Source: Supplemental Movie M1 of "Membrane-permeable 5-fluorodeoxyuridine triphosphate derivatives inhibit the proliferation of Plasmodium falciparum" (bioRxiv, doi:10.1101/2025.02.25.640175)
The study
The authors test cell-permeable derivatives of the nucleotide analogue 5-fluorodeoxyuridine triphosphate (cpFdUTP) on blood stages of the malaria parasite Plasmodium falciparum, grown in human red blood cells, and ask how the compound acts on the parasite.

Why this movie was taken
It is the treated condition of a live-imaging experiment on early schizonts; untreated and aphidicolin-treated parasites were filmed separately. The parasite carries 20 µM cpFdUTP (5-F-dUTP-01) in its medium. It episomally expresses PCNA1::GFP (green), a replication-fork protein that, in earlier work, gathers transiently in nuclei that are copying their DNA, and NLS::mCherry (magenta), which marks nuclei. Left panel: green and magenta merged. Right panel: brightfield with magenta. Confocal (Airyscan) stacks every 10 min for 12 h; the printed clock runs from 0 to 720 min. No scale bar is visible in the frames shown.

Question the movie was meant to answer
In a parasite exposed to the compound, where is the PCNA1::GFP signal over time, how does its strength change, and what do the nuclei do?

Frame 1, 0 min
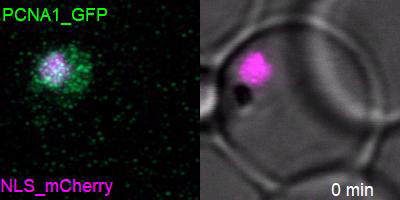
A single *P. falciparum* parasite sits inside a human red blood cell, at or near the start of schizogony, the stage in which it copies its DNA and divides its nuclei repeatedly within one shared cytoplasm before daughter merozoites form. In earlier work, neighbouring nuclei replicated asynchronously, each gathering PCNA1, the sliding clamp that holds polymerase on DNA, during its own S phase and releasing it afterwards; the first round took about 50 min (PMC9980825). PCNA1::GFP therefore reports when and where replication machinery is engaged, while NLS::mCherry counts nuclei. cpFdUTP should deliver a fluorinated dUTP analogue across the membranes; it could be built into DNA in place of thymidine or, if broken down to the monophosphate, starve the parasite of dTTP by blocking thymidylate synthase. The movie tests whether replication begins, stalls or finishes under this load.

At 0 min the parasite has one resolvable NLS::mCherry mass, so probably a single nucleus, beside a compact dark hemozoin crystal, the waste of haemoglobin digestion, which shows it has already fed substantially. PCNA1::GFP is speckled and only about twice as bright over the nucleus as over the surrounding cytoplasm, where much of it still lies. Some nuclear enrichment is expected even of unloaded clamps, so the nucleus is probably not in full S phase: either before its first round or already held back by the drug, which one frame cannot separate.

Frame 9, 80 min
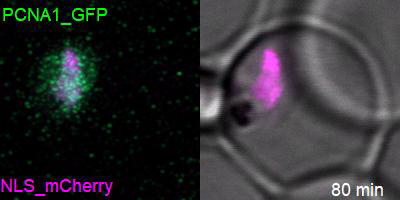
The parasite's nuclear compartment becomes unequal without clearly committing to replication. The NLS::mCherry mass broadens within 10 min. By 30 min it has a small, bright lobe joined to a larger, dimmer one, an arrangement that mostly persists to 80 min while its orientation keeps shifting. PCNA1::GFP lies over both lobes. It is clearly weaker over the bright one at 30 and 70 min but nearly equal at other times, so neither lobe consistently excludes it. It stays speckled, with much still in the cytoplasm, so no strong gathering on replicating DNA is visible.

The lobes may be two touching nuclei, or one deformed nucleus with uneven contents. No gap ever separates them, so I would not call this a division. The earlier "probably single nucleus" is now less secure, since two could have overlapped in that view.

The hemozoin changes outline and position between time points, probably because crystals tumble inside a still-fluid digestive vacuole. That argues against gross collapse of the parasite, though not against a replication block.

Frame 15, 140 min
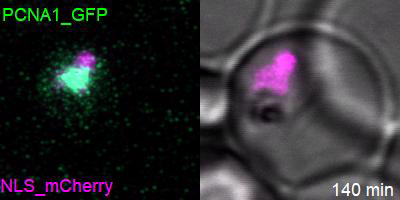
The parasite has now gathered PCNA1 in most of its nuclear material, as expected at S-phase entry, so 140 min under cpFdUTP has not stopped it from starting this step. The switch is abrupt: through 130 min PCNA1::GFP stays speckled over both lobes and the cytoplasm, then within 10 min it fills the larger lobe strongly while the surrounding cytoplasm dims by about a third. The parasite's total PCNA1::GFP does not rise, so the larger lobe has probably drawn in and retained an existing pool.

Part of that pool left the small NLS::mCherry-bright lobe. At 130 min this lobe carried about as much PCNA1 as the larger one; now it has less than half as much. Two touching nuclei that exchange clamps through the shared cytoplasm, with only one in S phase, would do this. So would one nucleus in which clamps leave a subcompartment for replicating DNA elsewhere; in earlier work PCNA1 gathered first in only part of a nucleus, next to the centriolar plaque (PMC10470535). Two nuclei remain my provisional reading.

PCNA1 gathering shows recruitment, not successful DNA synthesis. If forks stall on the analogue or for lack of dTTP, the signal might linger or decay abnormally; its duration, compared with untreated parasites, is the next test.

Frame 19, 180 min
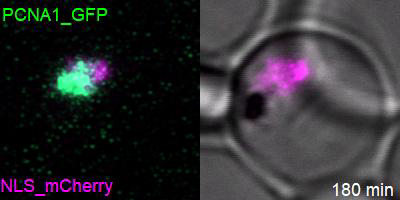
The larger nucleus keeps its PCNA1 loaded for 40 min, so the gathering at 140 min is sustained rather than a passing fluctuation. PCNA1::GFP stays strong in every time point, while the cytoplasmic haze still present at 140 min thins further, which suggests that most of the remaining free pool is also being captured. In earlier work nuclei held PCNA1 for some tens of minutes per S phase, so this duration does not yet separate working forks from stalled ones.

By 180 min PCNA1 is strongest on the side away from the small NLS::mCherry-bright lobe, where NLS::mCherry is relatively dim. It may be held in part of the nucleus, or in a nucleus partly overlapping another; the projected view cannot settle which. The small lobe picks up only occasional specks, so its presumed nucleus has not convincingly entered S phase. No nuclei separate.

The hemozoin keeps reorienting, so the digestive vacuole probably remains fluid and the cell has not visibly collapsed.

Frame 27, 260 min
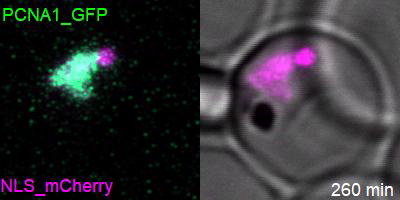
The larger nucleus stays locked in its PCNA1-loaded state while it enlarges. PCNA1::GFP has now been concentrated there for about 120 min, with no time point at which it clears; its brightest parts saturate the display, so a modest decline would be hidden. That outlasts the roughly 50 min of a first S phase in earlier work (PMC9980825), and blocking the polymerase with aphidicolin also kept PCNA1 in the nucleus (PMC10470535). Slow or stalled forks that keep their clamps, for want of dTTP or because of the analogue, become more likely. Without the untreated movie, back-to-back rounds or overlapping nuclei replicating in turn remain possible.

The NLS::mCherry area is about 1.4 times that just after gathering, and its total signal is up by about a quarter. The compartment is therefore probably growing as well as changing shape, though it does not divide. PCNA1 now covers most of the larger mass, so its bias to one side at 180 min was probably transient or a matter of viewing angle.

The small lobe becomes rounder and sits on a narrow junction, still almost free of PCNA1. It could be a sister nucleus not in S phase, but a PCNA1-poor nuclear subcompartment, perhaps the nucleolus, or a protrusion would look similar, so my two-nuclei reading stays provisional.

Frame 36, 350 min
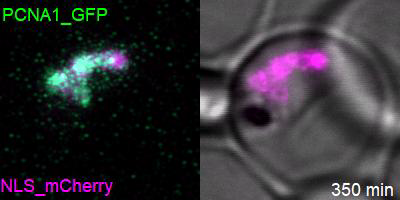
The nuclear compartment keeps enlarging and loses its even shape while PCNA1 stays loaded, now about 210 min after gathering, and no cytoplasmic PCNA1 haze returns to mark a clean exit from S phase. NLS::mCherry now covers about 1.7 times the area it did just after gathering. Until about 300 min PCNA1::GFP still fills most of the larger mass. From 320 min that mass stretches into an irregular, lobed chain, and PCNA1 breaks into uneven clumps, strongest in two lobes by 350 min, with PCNA1-poor nuclear material between them. Its peak brightness eases, but total nuclear signal does not fall, so PCNA1 is spread over more nucleus rather than unloaded.

The clumping may reflect forks persisting only in some chromatin, a nucleus trying to segregate incompletely copied DNA, or several nuclei resolving from overlap. No lobe separates, so division is not shown. The longer PCNA1 persists, the better stalled or slow forks fit, though successive rounds remain possible without the untreated movie.

NLS::mCherry now forms a broader bridge to the small lobe, and PCNA1 runs along it to the lobe's edge. This weakens my two-nuclei reading in favour of one connected, deformed nucleus, but touching nuclei could look the same.

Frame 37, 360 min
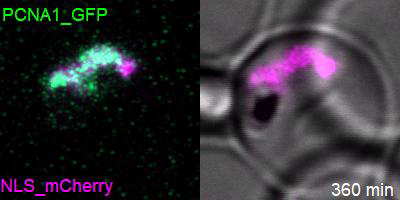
The parasite's nuclear compartment keeps its PCNA1 loaded, now about 220 min after gathering, and it still neither divides nor returns PCNA1 visibly to the cytoplasm. What changes is the arrangement: the separate central clump of PCNA1::GFP at 350 min gives way to a more continuous, speckled stretch along the arched middle, while the clump at the end far from the small lobe persists. The central clumping was therefore short-lived or a matter of viewing angle, so it is weak evidence for a nucleus partitioning its DNA. The persistent end clump, rich in PCNA1 relative to NLS::mCherry, may be a more stable replication domain or a separate overlapping nucleus.

The small lobe swings inward but stays joined by NLS::mCherry and almost free of PCNA1. Its paler look in the overlay partly reflects bright background there, so I would not infer more nuclear import. The hemozoin turns again, so the vacuole probably remains fluid.

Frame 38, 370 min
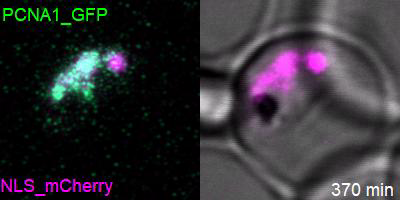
The small NLS::mCherry-rich lobe is now joined to the PCNA1-loaded mass by only a thin, dim neck. It has rounded up, while the larger mass has shortened from an arch into a compact wedge. The neck looks almost like a gap, but NLS::mCherry still runs through it at about half the brightness of the larger mass. It was nearly as thin at 280–290 min, so this is another swing of a flexible junction rather than a first separation, and it does not show that the PCNA1-loaded nucleus has divided. One nucleus with a constricted neck and two nuclei pressed together would both fit.

The larger mass still holds PCNA1, now about 230 min after gathering, with no clear return to the cytoplasm. The far-end clump persists, as does a smaller one on the inner side, so PCNA1 probably remains on some chromatin domains or on overlapping nuclei. PCNA1::GFP specks also sit at the lobe's near edge. Persistent loading still fits slow or stalled forks, but does not prove them.

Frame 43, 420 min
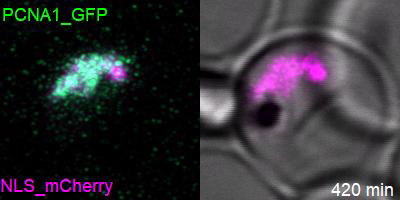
The parasite's nuclear compartment remains loaded with PCNA1, now about 280 min after gathering, and the lobe that had stood apart from replication now carries PCNA1 too. From 380 min PCNA1::GFP extends over the small NLS::mCherry-rich lobe, mainly along its outer side. At 380, 400 and 410 min the lobe's signal approaches that of the larger mass, against roughly a quarter to a half through most of 150–330 min; its core stays the poorest part at 420 min. Either clamps are reaching chromatin around a PCNA1-excluding subcompartment, perhaps the nucleolus, or a second nucleus is belatedly loading. Overlap in projection could exaggerate both.

NLS::mCherry joins the lobe and mass throughout, with a broader neck from 390 min, so no division is shown.

In the larger mass the far-end clump disperses by 390 min into more continuous signal, so it was not a stable replication domain. A faint speckled PCNA1 haze becomes visible around the hemozoin by 410 min, far weaker than the cytoplasmic signal before gathering. Without a fall in nuclear PCNA1, this is more likely new synthesis than S-phase exit, and loading still fits slow or stalled replication.

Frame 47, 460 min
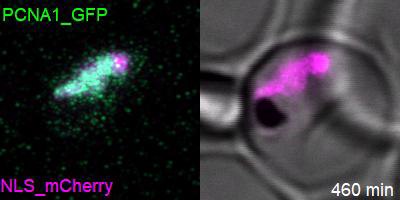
The parasite's nuclear compartment is still loaded with PCNA1, now about 320 min after gathering, and has not divided. PCNA1::GFP breaks into patches along the larger mass at 440 and 450 min, including a clump at the end near the hemozoin, then forms a compact, tapering band by 460 min. Patches that reform within 10 min are more likely chromatin shifting in a deformable nucleus, or a changed view, than daughter nuclei separating.

The NLS::mCherry-rich lobe swings into line with the mass. Its neck is thin at 430 min but broad from 440 min, which again favours one connected nucleus, although a tightly apposed sister remains possible. The lobe is PCNA1-poor at 430 min, but by 450 min PCNA1 at its base and over it makes it about as bright as the mass, so its exclusion of PCNA1 is no longer constant.

At 460 min the faint PCNA1::GFP haze around the nucleus and vacuole is much as it was at 410–420 min. It could be slow release or new synthesis, but with nuclear signal still strong and the haze not building up it does not mark S-phase exit.

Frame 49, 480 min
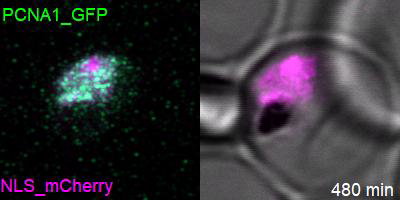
The parasite's nuclear compartment stays loaded with PCNA1, now about 340 min after gathering, while its profile opens from a tapering band into a broad mass. At 470 min NLS::mCherry shows several joined lobes, which close up into a more compact shape by 480 min. A nucleus is unlikely to grow that much in 20 min, so a flattened or folded one probably turned or unfolded. PCNA1::GFP becomes patchier and locally dimmer over this larger area, which could be the same pool spread out; I would not call it unloading, because the faint cytoplasmic haze does not clearly strengthen. That makes early release at 460 min less likely.

The NLS::mCherry-rich lobe now lies within the outline of the mass, its core still PCNA1-poor and PCNA1 around it. This fits a PCNA1-excluding subcompartment, but a sister nucleus overlapping in projection would look the same. No division is shown, and prolonged loading still fits slow or stalled forks.

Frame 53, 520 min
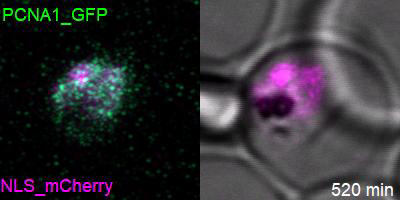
The parasite's PCNA1 thins out sharply over a spreading nuclear compartment, about 380 min after gathering. The brightest PCNA1::GFP had already eased gradually since about 300 min. Through 500 min it remains dense, with patches shifting around the NLS::mCherry-rich lobe; by 510 min it is more granular. Between 510 and 520 min its peak brightness drops by about a quarter while NLS::mCherry comes to cover about a fifth more area. The parasite's total PCNA1::GFP hardly changes in that step, and the faint haze around the hemozoin does not rise clearly. The clamps are therefore probably being spread out with the nuclear material rather than released into the cytoplasm.

This does not look like S-phase exit, because PCNA1 stays enriched over nuclear material and no daughter nuclei separate. NLS::mCherry also thins in the larger mass, which extends around the hemozoin as a dim arm, while the lobe stays bright. With the mass so diluted, the lobe no longer has less PCNA1 than its surroundings. A flattening nucleus fits best; a focus change could add to it, and a leaking nuclear envelope is unproven.

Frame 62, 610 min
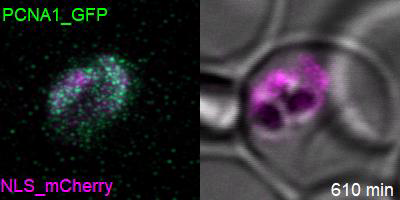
The parasite's nuclear material is now drawn into two PCNA1-bearing arms around the hemozoin, but a completed division is still not shown. By 540 min a gap divides the arm holding the NLS::mCherry-rich lobe from a dimmer one. Their upper ends stay apart at 580 to 600 min, yet dim signal joins them lower down at 560 min and they again look nearly continuous by 610 min. One nucleus bent around the digestive vacuole, a failing segregation, or two apposed nuclei would all fit.

PCNA1::GFP sharpens briefly in both arms at 540 min, then stays grainy. About 470 min after gathering it is still roughly three times as bright over nuclear material as over the cytoplasm, but at about half its peak density. Total nuclear PCNA1 is also lower than at 420 min, by about 30%, without a matching cytoplasmic rise. Bleaching, turnover or focus could explain that, and wholesale release could not. Slow or stalled replication still fits.

The NLS::mCherry-rich lobe remains the brightest spot in its arm at 610 min but carries about as much PCNA1 as its surroundings, so it is less clearly a non-replicating sister nucleus. The hemozoin, a single main mass through 590 min, lies as two dark clumps at 600 and 610 min, so the vacuole's contents are rearranging as the nuclear material spreads around them.

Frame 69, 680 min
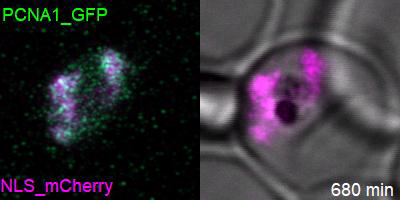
The parasite's nuclear material is pulling apart into two masses on opposite sides of the hemozoin, both still carrying PCNA1 about 540 min after it first gathered. The separation is not steady: a gap at 620 min narrows, NLS::mCherry forms a continuous arch at 640 min, and the arms part again from 660 min. By 680 min the gap is the widest yet, though a dim tail from the smaller mass runs along the vacuole. Two nuclei have become more plausible, but the repeated rejoining also fits one nucleus draped over the vacuole, or incomplete segregation of unfinished DNA.

PCNA1::GFP makes a brief clump at the smaller arm's tip at 660–670 min, then spreads through that mass, without obvious release into the cytoplasm. Both masses keep their PCNA1, which argues against a simple S-phase exit before division and still fits slow or stalled forks.

NLS::mCherry is now bright in several lumps that overlap PCNA1, so the PCNA1-poor lobe can no longer be followed. That weakens the stable-nucleolus idea.

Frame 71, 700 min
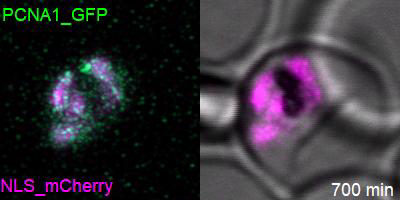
The parasite's nuclear material is becoming more lobed while PCNA1 stays concentrated on it, about 560 min after gathering. The smaller mass rounds up at 690 min with a dim tail, then lies as an arc along the hemozoin by 700 min. The larger mass broadens and resolves into about three NLS::mCherry-rich lobes, with narrow dim seams but no clear gaps. These could be nuclei resolving from overlap, or folds and fragments of one nucleus with unfinished DNA; one time point cannot establish multiplication. The two arms remain apart beside the hemozoin, making two nuclei somewhat more plausible, though a link hidden by the crystal is possible.

PCNA1::GFP is uneven across all lobes, without a clear rise in the cytoplasm. At 700 min a compact, NLS::mCherry-poor focus appears between the arc's tip and the hemozoin. It may be clustered PCNA1 at damaged DNA or an aggregate outside the nucleus, but crystal autofluorescence could mimic it. Persistent loading still fits slow or stalled forks.

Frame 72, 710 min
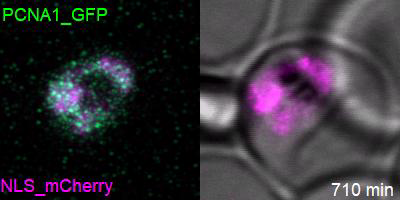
The parasite's nuclear material rearranges again without a clear division, and PCNA1 is still enriched on it about 570 min after gathering. Two of the three lobes seen at 700 min now form one compact NLS::mCherry-rich mass, while the third is dimmer and more diffuse. Lobes that merge within 10 min were more likely folds or overlapping parts than newly formed nuclei, so that reading weakens. The opposite arm shortens and stays distinct, but faint NLS::mCherry and PCNA1 now extend past the hemozoin toward it, so a connection between the two sides remains possible.

PCNA1::GFP forms a speckled ring that reaches NLS::mCherry-poor regions around the vacuole. Some may lie outside the nucleus, but the surrounding cytoplasm does not brighten and the nuclear signal does not fall, so release is not supported. The compact focus of 700 min is gone, which argues against a stable aggregate or a lasting damage site. The hemozoin, which has been split into two clumps for most of the time since 600 min, now looks looser and striped, probably because crystals are shifting in a vacuole that is still fluid.

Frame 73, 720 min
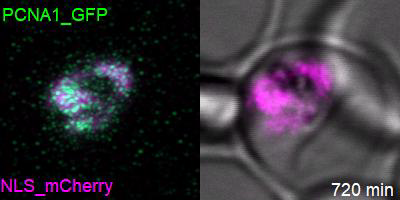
The parasite ends the 12 h record with PCNA1 still concentrated on its nuclear material, about 580 min after gathering, and without a convincing completed division. PCNA1::GFP sharpens again into coarse patches over the larger mass and its lower lobe, and the speckled haze near them thins, so the ring at 710 min was another reversible change in shape or focus.

NLS::mCherry now extends more broadly from the larger mass around the hemozoin, and small patches partly fill the gap on its other side. Two bright masses are still recognisable, but dim signal joins them, so one nucleus wrapped around the vacuole, incomplete segregation and apposed nuclei all remain possible. The nuclear compartment has meanwhile grown: its projected area is nearly three times, and its total NLS::mCherry about two and a half times, that just after gathering. The parasite therefore kept making or importing nuclear protein, although this does not show that its DNA increased.

Overall, cpFdUTP did not prevent PCNA1 recruitment, but no clean release followed. In other work untreated nuclei lose PCNA1 between S phases (PMC13408688), while aphidicolin keeps it in the nucleus (PMC10470535). PCNA1 never clears at any 10 min time point here, so slow or stalled replication, probably from dTTP shortage or analogue incorporation, fits better than successive normal rounds in one nucleus. Overlapping nuclei could still replicate in turn, and the movie measures neither DNA synthesis nor damage.

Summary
In a *P. falciparum* schizont, nuclei copy DNA and divide within shared cytoplasm. PCNA1, the clamp that holds polymerase on DNA, gathers in a nucleus during its S phase, about 50 min for a first round in other work (PMC9980825), and then disperses. cpFdUTP should deliver an analogue that enters DNA or depletes dTTP.

This parasite began with one resolvable NLS::mCherry mass and speckled PCNA1::GFP, only about twice as bright over the nucleus as in the cytoplasm. By 30 min a small, bright lobe adjoined a larger mass. Between 130 and 140 min PCNA1 filled the larger mass while the cytoplasm and the small lobe dimmed, probably by capture of an existing pool. PCNA1 never cleared from the nuclear material afterwards. The nuclear compartment kept growing, to nearly three times its projected area by 720 min. Peak PCNA1 density eased from about 300 min and dropped sharply at 520 min as nuclear material spread around the hemozoin, without a matching cytoplasmic rise. Two masses stood apart at 580–600 and 660–700 min, but dim links reappeared between and after these times.

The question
PCNA1::GFP is weakly nuclear at 0 min, gathers abruptly in the larger nuclear mass at 140 min, and remains strong at 260 and 420 min. By 520–610 min its peak density is about half, but total parasite signal falls much less, so most of the weakening is spreading. Nuclear PCNA1 is still about three times the cytoplasmic level at 610 min and patchy but enriched at 720 min. The nuclei enlarge, deform, lobe and spread around the vacuole; complete division is not established.

The movie answers partly. Localization and prolonged retention are clear. Strength is approximate, because the brightest pixels are clipped from 140 to about 350 min, and nuclear number is ambiguous in projection. Replication begins or is attempted under the compound; slow or stalled forks fit best, since aphidicolin also keeps PCNA1 in the nucleus (PMC10470535) and untreated nuclei lose it between S phases (PMC13408688). One parasite, without its untreated comparison, cannot prove that cpFdUTP causes this or exclude overlapping nuclei replicating in turn.

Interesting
1. The small NLS::mCherry-rich lobe has about as much PCNA1 as the larger mass before 140 min, falls to roughly a quarter to a half of it through most of 150–330 min, and regains PCNA1 intermittently from 380 min. By 520 min it is no longer PCNA1-poor. It could be a late-replicating sister nucleus or a subcompartment such as the nucleolus. I am confident of the contrast and its loss, not of its identity. Nucleolar, nuclear-envelope and DNA labels in three dimensions would test it.

2. Between 140 and 720 min the nuclear material grows nearly threefold in projected area and about 2.5-fold in total NLS::mCherry, without clear division. Growth seems likely as well as flattening, but reporter expression alone could raise the total, and DNA may or may not have increased. Confidence is moderate for growth, low for cause. Measuring nuclear volume and DNA content, with spindle and envelope markers, would separate these.

3. Hemozoin alternates between compact and open outlines in the first half (open at 20, 120–140, 300 and 380 min), stays one main mass through 590 min, lies as two dark clumps at 600–670 min, and looks diffuse at 720 min. The vacuole may be reorganizing or its crystals dispersing. Confidence is low because focus could mimic this. A vacuole-membrane marker with brightfield stacks, in treated and untreated parasites, would test it.

